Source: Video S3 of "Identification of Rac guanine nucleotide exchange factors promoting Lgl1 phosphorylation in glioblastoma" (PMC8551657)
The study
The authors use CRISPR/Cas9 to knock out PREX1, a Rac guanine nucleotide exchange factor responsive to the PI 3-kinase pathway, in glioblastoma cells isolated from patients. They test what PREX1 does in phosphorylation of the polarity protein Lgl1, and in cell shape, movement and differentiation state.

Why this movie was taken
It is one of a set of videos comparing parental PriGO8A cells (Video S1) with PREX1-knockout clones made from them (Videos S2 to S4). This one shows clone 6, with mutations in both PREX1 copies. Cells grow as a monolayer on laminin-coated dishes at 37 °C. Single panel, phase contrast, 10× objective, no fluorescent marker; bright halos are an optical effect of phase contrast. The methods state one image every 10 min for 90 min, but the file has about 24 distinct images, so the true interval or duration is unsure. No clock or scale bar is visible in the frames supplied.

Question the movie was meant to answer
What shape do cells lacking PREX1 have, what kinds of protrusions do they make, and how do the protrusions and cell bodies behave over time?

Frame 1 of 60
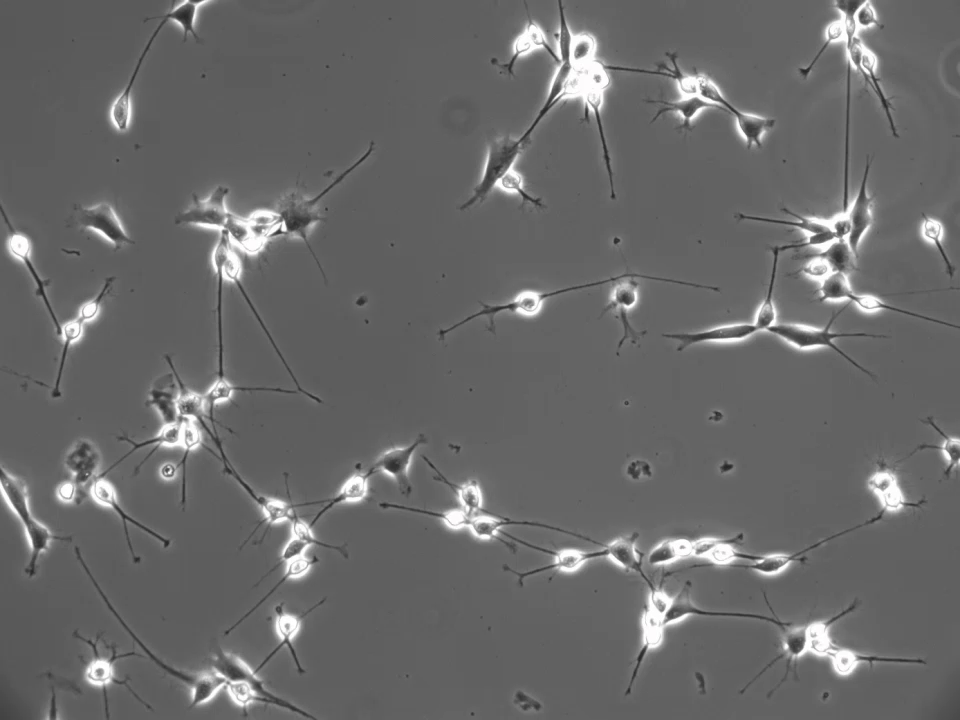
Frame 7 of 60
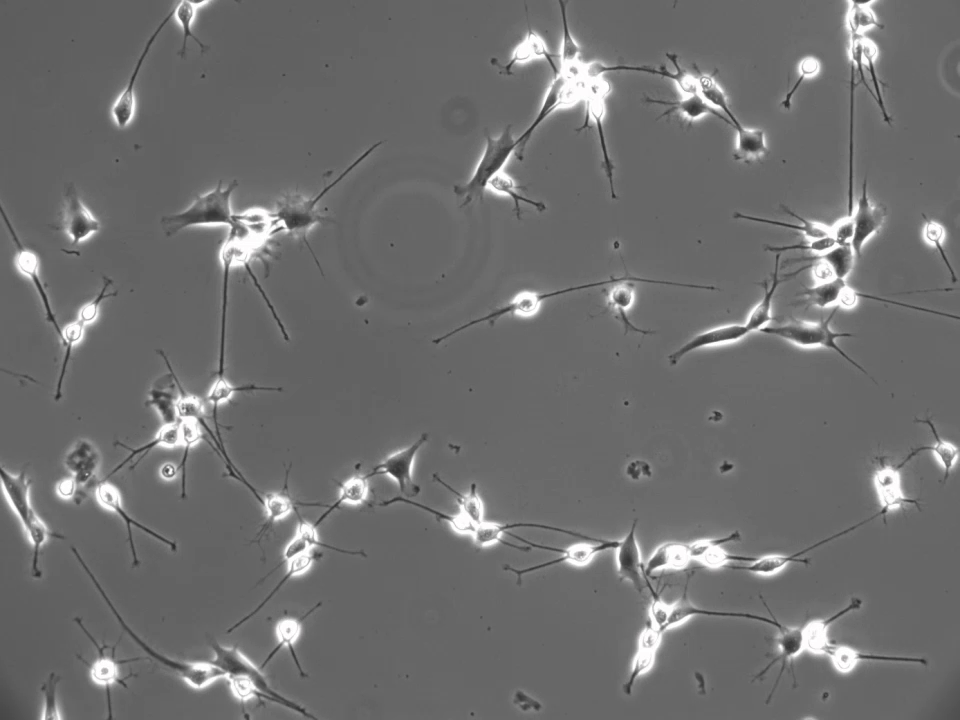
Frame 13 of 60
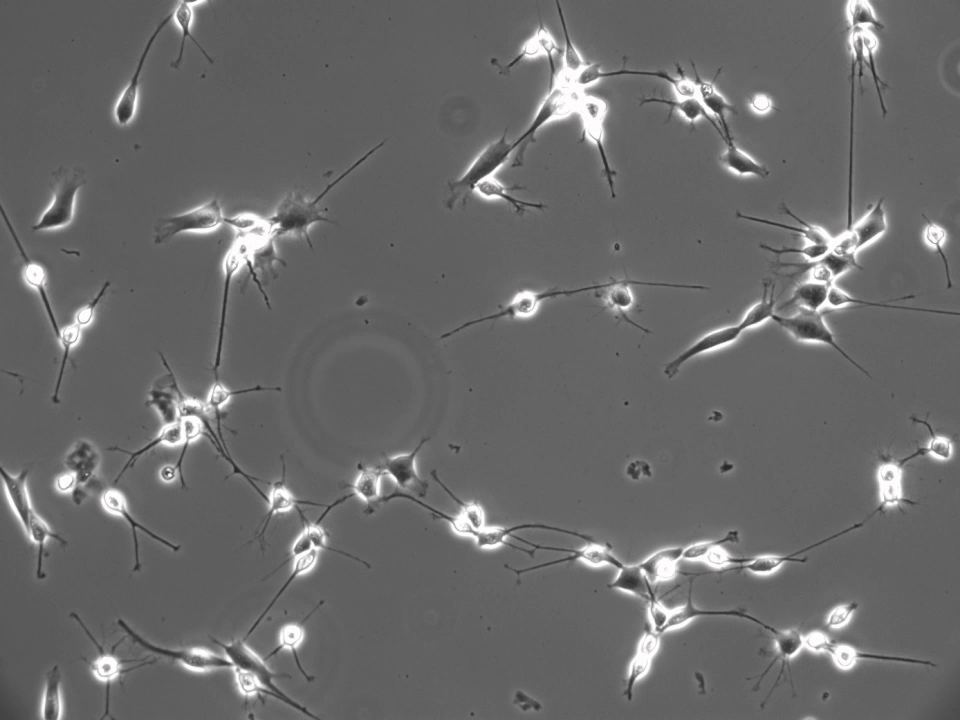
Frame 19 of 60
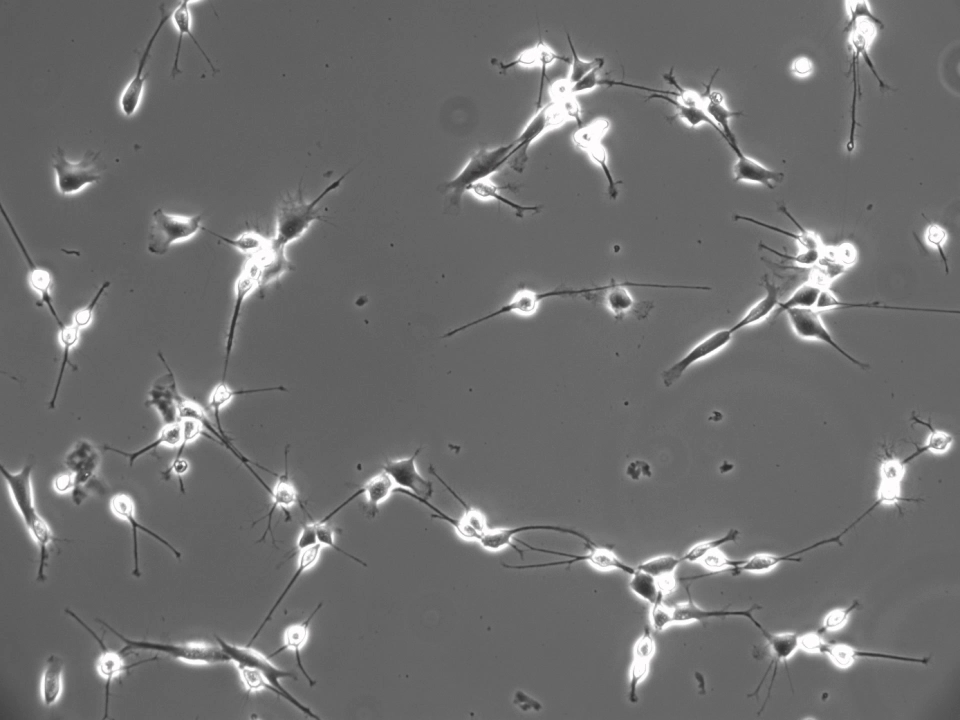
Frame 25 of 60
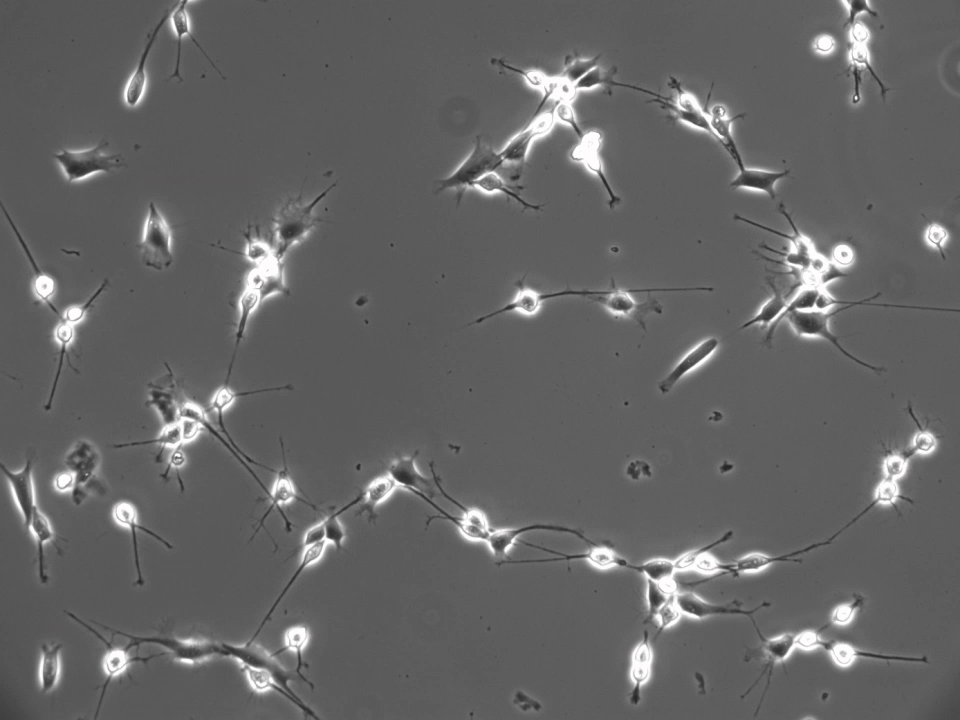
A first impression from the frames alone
A small particle is taken onto a cell process and carried back to the cell bodies. The small phase-ring body lies apart from the bodies, beside a thin downward process, and hardly moves through frames 1-13. By frame 19 it sits on that process. Between frames 19 and 37 it moves along it to the base of the cluster, where it stays to frame 55. Nearby debris on bare laminin does not move, so stage drift is not the cause. The shift is about one body width. Inference: the process captured an apoptotic body, fragment or vesicle-like object and brought it in by retrograde surface flow or by shortening, perhaps before engulfment. Rac usually supports engulfment, so uptake in PREX1-null cells would suggest another Rac activator. Plain dragging by a retracting process is the simplest alternative, and uptake itself is not shown.

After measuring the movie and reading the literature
Tumour cell's thin arm carries debris inward
In one event in one brain-tumour cell lacking the protein PREX1, a small round body touched by a side branch of a thin cell arm moved in to the cell bodies while the ends of the arm stayed out; it was not seen to be swallowed, and no second case was found.

What cannot be settled comes first. This is 1 event in 1 movie; uptake, the motor, the nature of the body and any role of PREX1 or Rac are untested, and the files hold no marker or treatment that could test them. My automatic search failed its positive control, so no rate and no knockout-versus-parental comparison is possible.

What is seen is real. The file has 10 distinct images, consistent with the stated 10-min interval. Debris on the dish hardly drifts. A small ring-like body lies below a cell cluster, with a side branch of a downward process already at its halo in the first image. Its behaviour before contact is therefore not recorded. It barely moves for three images, then shifts 15.5, 7, 10 and 4 px inward, ending against the lower edge of the cluster: 29 px net, about two and a half times its own width. Its outline stays visible to the end.

The useful test is whether it rode in on a shortening process. The main tip did shorten by 17 px, but before the body moved in. While the body moved 15.5 px and then 7 px, that tip did not shorten, and two tips were still out when the body had reached the cluster. Transport over or along a persisting process is the best reading, about 55%. Shortening and regrowth of the side branch within one 10-min gap remains at about 25%. Against the favoured reading, the step with both tips clearly fixed is only 7 px with about 2 px error, the process swings left in the next step, and the body finishes beside the process. The speed, about 0.7-1.4 um/min on an uncertain scale, is below or near published actin retrograde flow and proves no mechanism.

No repeat was found: 0 of 5 other movies, with only selected particles viewed closely in S1, S2 and S4, and S7 and S8 merely glanced at. Several particles there were touched or passed by processes and not carried in.

The paper treats these videos as evidence on protrusions and motility. Fig. 4, which shows this experiment, and Figs 5 and 8 do not show the event, and no mention was found in the text examined. The nearest known result is PMC3312890: astrocyte processes adhere to dead cells and drag them to the soma. Macrophages lacking Arp2/3 activity draw corpse pieces down filopods (PMC7262594). What remains new is one example in one PREX1-null glioblastoma cell. The inference about another Rac activator does not follow, because uptake was not seen.

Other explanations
1) Side branch shortened with the body attached, then regrew (about 25%). For: first step starts at the side-branch contact; 10-min gaps. Against: at f19 a side branch extends out near where the body had been, and from f19 to f25 both tips hold within about 2 px while the body moves 7 px. Shortening of the whole process at the time of movement is contradicted.
2) Sweep by the swinging process, or soma advance (about 10%). For: process swings left f25-31. Against: the body moves up and right, and the lower soma edge stays near y 447 by eye.
3) A small live cell moving itself (about 7%). For: late change in shape and contrast. Against: no protrusions of its own seen, barely moves for 20 min.
4) Bleb of the cluster cell (under 2%): separate from the somata in the first images.
5) Drift or repeated frames (under 1%).

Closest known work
NEAREST: PMC3312890 (opened). In mouse neural stem cell-derived cultures, astrocyte processes adhere to dead cells and drag them to the cell body, then engulf them. Same: process contact, then inward transport of a large body. Differs: normal astrocytes after scratch injury, engulfment proven. What is left as new: one such transport, without uptake, in a PREX1-null glioblastoma cell.
PMC7262594 (opened): SCAR- or Arp3-deficient fly macrophages draw small corpse pieces down a filopod shaft. Same: thin protrusion used where lamellipodia are lacking. Differs: fly macrophages in vivo, uptake shown.
PMC2518865 (opened): virus particles travel inward on HeLa filopodia by myosin II-dependent retrograde flow. Differs: 55 nm cargo.
PMC12518277 (abstract only): P-Rex1 controls neutrophil phagocytosis of bacteria independently of catalytic activity.
PMC7864402 (abstract only): non-professional phagocytosis of dead cells by normal tissue lines.

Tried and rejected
Template search in six movies: failed its positive control (the known event was not returned as a track of five or more images), so its lack of repeats counts for nothing.
Ring-fit radius: always at the search limit, so only centres are used; fit weakest at f25.
Tip measure after f25: the process swings and leaves the box, so later values are not used as numbers.
Candidate repeats, none a carry-in: S2 two-part body shifts once between f1 and f7 then stays, cause unresolved; S2 bright particle stays when its process withdraws; S4 small ring touched by a cell, not carried; S4 swelling moves outward; S1 ring by a cluster moves a few px as cells close on it.
Static control in the main movie at (66,493): unreliable because neighbours moved. S1 static bodies: about 2 px shift.
Search on phagocytic doublecortin-positive progenitors: nothing relevant.

